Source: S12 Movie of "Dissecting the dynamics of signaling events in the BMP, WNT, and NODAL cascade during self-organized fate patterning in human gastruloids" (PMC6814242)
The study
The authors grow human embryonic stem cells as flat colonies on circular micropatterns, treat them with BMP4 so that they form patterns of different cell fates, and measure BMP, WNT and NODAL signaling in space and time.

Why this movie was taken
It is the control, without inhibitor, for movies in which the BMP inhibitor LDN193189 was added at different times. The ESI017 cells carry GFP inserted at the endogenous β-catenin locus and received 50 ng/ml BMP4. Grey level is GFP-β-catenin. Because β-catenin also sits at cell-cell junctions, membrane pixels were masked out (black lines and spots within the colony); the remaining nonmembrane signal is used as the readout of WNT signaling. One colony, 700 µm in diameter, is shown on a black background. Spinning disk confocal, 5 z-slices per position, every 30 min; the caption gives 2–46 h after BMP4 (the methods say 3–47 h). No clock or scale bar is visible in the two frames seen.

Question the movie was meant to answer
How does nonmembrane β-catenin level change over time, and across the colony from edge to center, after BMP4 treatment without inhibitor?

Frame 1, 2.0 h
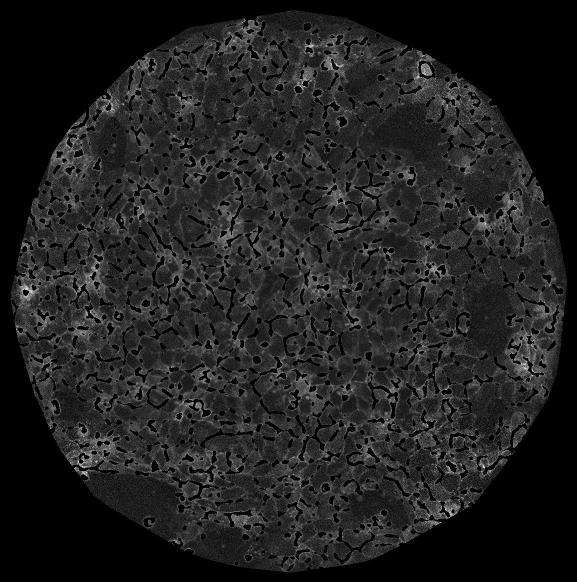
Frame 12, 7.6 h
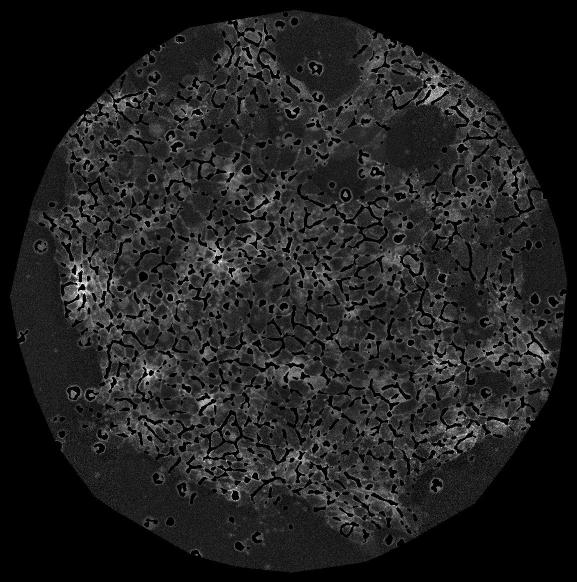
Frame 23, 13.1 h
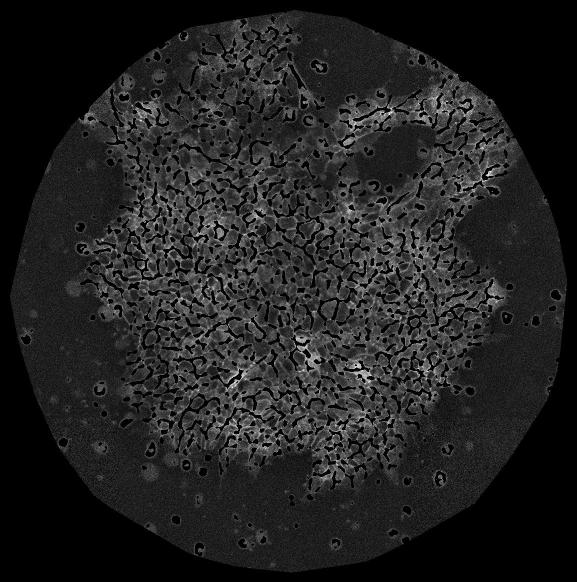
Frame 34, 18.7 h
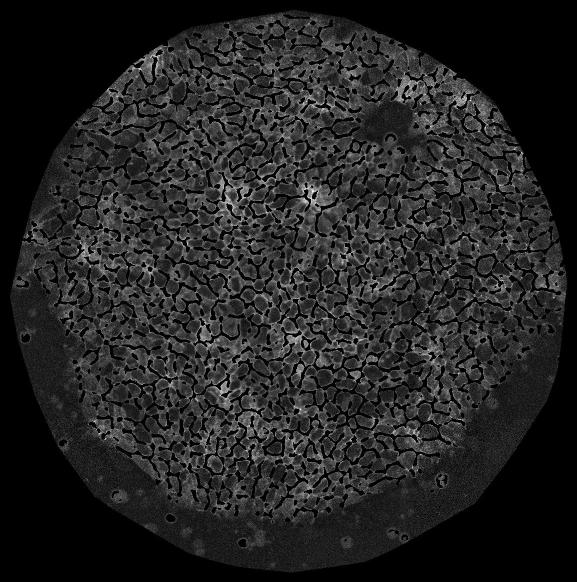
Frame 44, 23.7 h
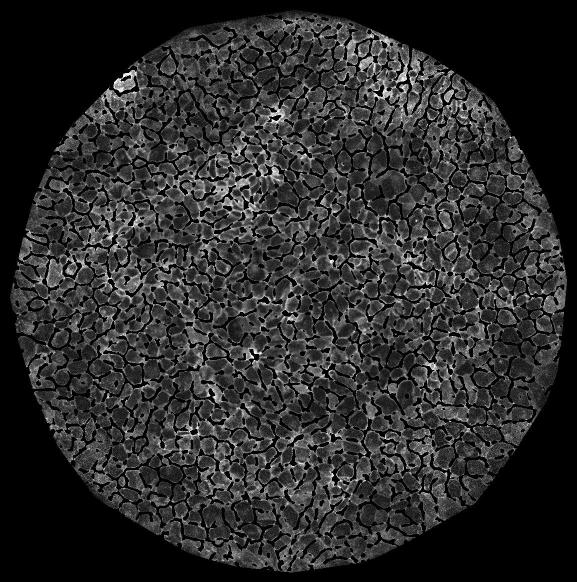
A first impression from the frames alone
The micropatterned sheet retracts from its margin and then recovers fully within a day. Seen: the connected sheet withdraws from about 3 h to 14 h, leaving roughly a third of the pattern bare, then reverses and is confluent by about 22–23 h, before the radial pattern appears. The background describes no such event. From the earlier notes: a BMP-blocked colony also retracts but reverses later, and another uninhibited colony hardly retracts, so the retraction is neither BMP-dependent nor obligatory. Inference: a switch from high contractility to adhesion and spreading, possibly hastened by BMP. Medium change, imaging stress or poor coating are ordinary causes.

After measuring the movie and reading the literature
Stem-cell disc shrinks, then refills its pattern
Five of six filmed discs of human stem cells pulled back from parts of their edge in the first day and then refilled their circle, which the authors already report and attribute to removing a drug that relaxes cells; the single film of a disc with BMP blocked from the start shrank more and refilled about 14 hours later.

The cause cannot be tested here: no movie keeps the ROCK inhibitor on and no force was measured. What can be tested is whether the sheet really withdraws and returns, and it does.

In the main colony, bare area rises from 3% at 2 h to about 28% at 14 h (22-35% depending on threshold) and vanishes by 21-22 h. Matching local texture between frames shows the outer sheet moving inward at about 5 um/h at 6-10 h and outward at about 9 um/h at 14-18 h. The bare zones are flat background with debris. This is tissue movement, not bleaching or focus.

Five of six colonies examined retract and refill; the S15 control does not (under 3%). The event is thus common, not obligatory, and does not strictly need BMP, since it occurs in the one colony blocked from 0 h. Sheet motion inward was found in three of four retracting 700-um colonies. In S10 bare patches opened without it, so tearing or cell loss also plays a part.

The source paper already says so: colonies initially contract in response to withdrawal of Rock-Inhibitor and then fill the pattern, within 20 h. Its S4B Fig, averaging nine colonies, contains the trace: an edge dip that widens from 3 to about 10 h and fills by 16-20 h. A later paper with the same colony size removes ROCK inhibitor as it adds BMP4. The first reader's outline of contractility followed by spreading is reasonable, but the event and trigger were known.

One lead remains. With LDN from 0 h, one colony shrank to a 37% gap, reversed near 21 h and closed at 35 h; three of three sisters with BMP for at least 11 h reversed at 13-15 h and closed at 21-23 h, one keeping a small remnant to about 30 h. The published LDN@0h curves (N = 3) stay low at the edge to 25 h, which agrees but cannot separate missing cells from weak signal. One movie is not enough, and deeper shrinkage could itself delay closure. I give it even odds or slightly less.

A practical point: analysis uses one colony mask, with no bare-area step described. At 14 h here the outer band reads 37.5 overall but 48.6 in covered pixels, against 68.7 at the centre. About a third of the apparent edge deficit is empty surface; the rest is not. In this colony cover is complete by 22 h, before the later ring appears.

Verdict: observation confirmed, already in the source paper, low interest.

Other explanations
1. Density, coating or seeding differences as main cause (0.10; likely a modifier). For: bare fraction ranges from under 3% to 37%. Against: the same surface is later fully covered.
2. Death and shedding of edge cells with regrowth (0.05 as main cause; contributes). For: round debris in bare areas, and no inward motion in S10. Against: inward then outward motion at up to 5 and 9 um/h in the main colony. Cell number was not counted.
3. Imaging stress or medium change (0.04). S15 barely retracts although imaged at a similar or higher rate (interval assumed). No non-imaged colony at 14 h exists; S7A Fig shows a non-imaged colony only at 47 h, looking similar.
4. Focus, bleaching or masking artefact (0.01): contradicted by motion and stable contours.
5. For the late LDN colony, chance variation (0.5): one colony, and it also shrank furthest. The LDN@0h curves (N = 3) agree with delay, but low signal in cells that are present would look alike.

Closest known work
Nearest: PMC6814242 (source, opened): same event and same cause in text, and its trace in S4B Fig. Left as new: only a measured covered area and sheet speed, and an unproven delay in one LDN@0h colony.
Nearest outside: PMC9106331 (opened, passages): same colony size, ROCK inhibitor removed as BMP4 is added, outer-cell spreading linked to Wnt; no retract-refill cycle in passages returned. PMC4585749 (opened, passages): expanded edge cells after BMP4, and strong myosin and traction at undifferentiated colony edges; unconfined colonies over days. PMC7728446, PMC6398983, PMC6234031 (opened, keyword passages): micropattern protocols; no such kinetics found. PMC11908352 (abstract in search only): epithelial active wetting.

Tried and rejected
Density of masked membrane pixels as detector: 17% 'bare' at 2 h in a nearly confluent sheet, rejected. First S7 segmentation over-called dim interior (22% at 3 h, 33% peak); replaced by a check (0-3.5% at 3 h, 16-20% peak), and the earlier claim of a corrected S7 radial profile is withdrawn. Claim that the sheet is imaged clearly more often in S15 softened: its interval is assumed (105 frames over 2-46 h). Claim that refilling is too fast for proliferation dropped: cells were not counted; the motion test replaces it. Measurements against: S15 no retraction at any threshold; S10 no inward motion and a remnant to about 30 h; S11 inward only at 6-10 h (-1.8 um/h), about zero at 10-14 h while bare area was still growing; S15 also shows mild outward motion (+2.8 um/h at 18-22 h) without retraction, so outward motion near 20 h is not specific to refilling. Ten searches found no paper on BMP-accelerated respreading.

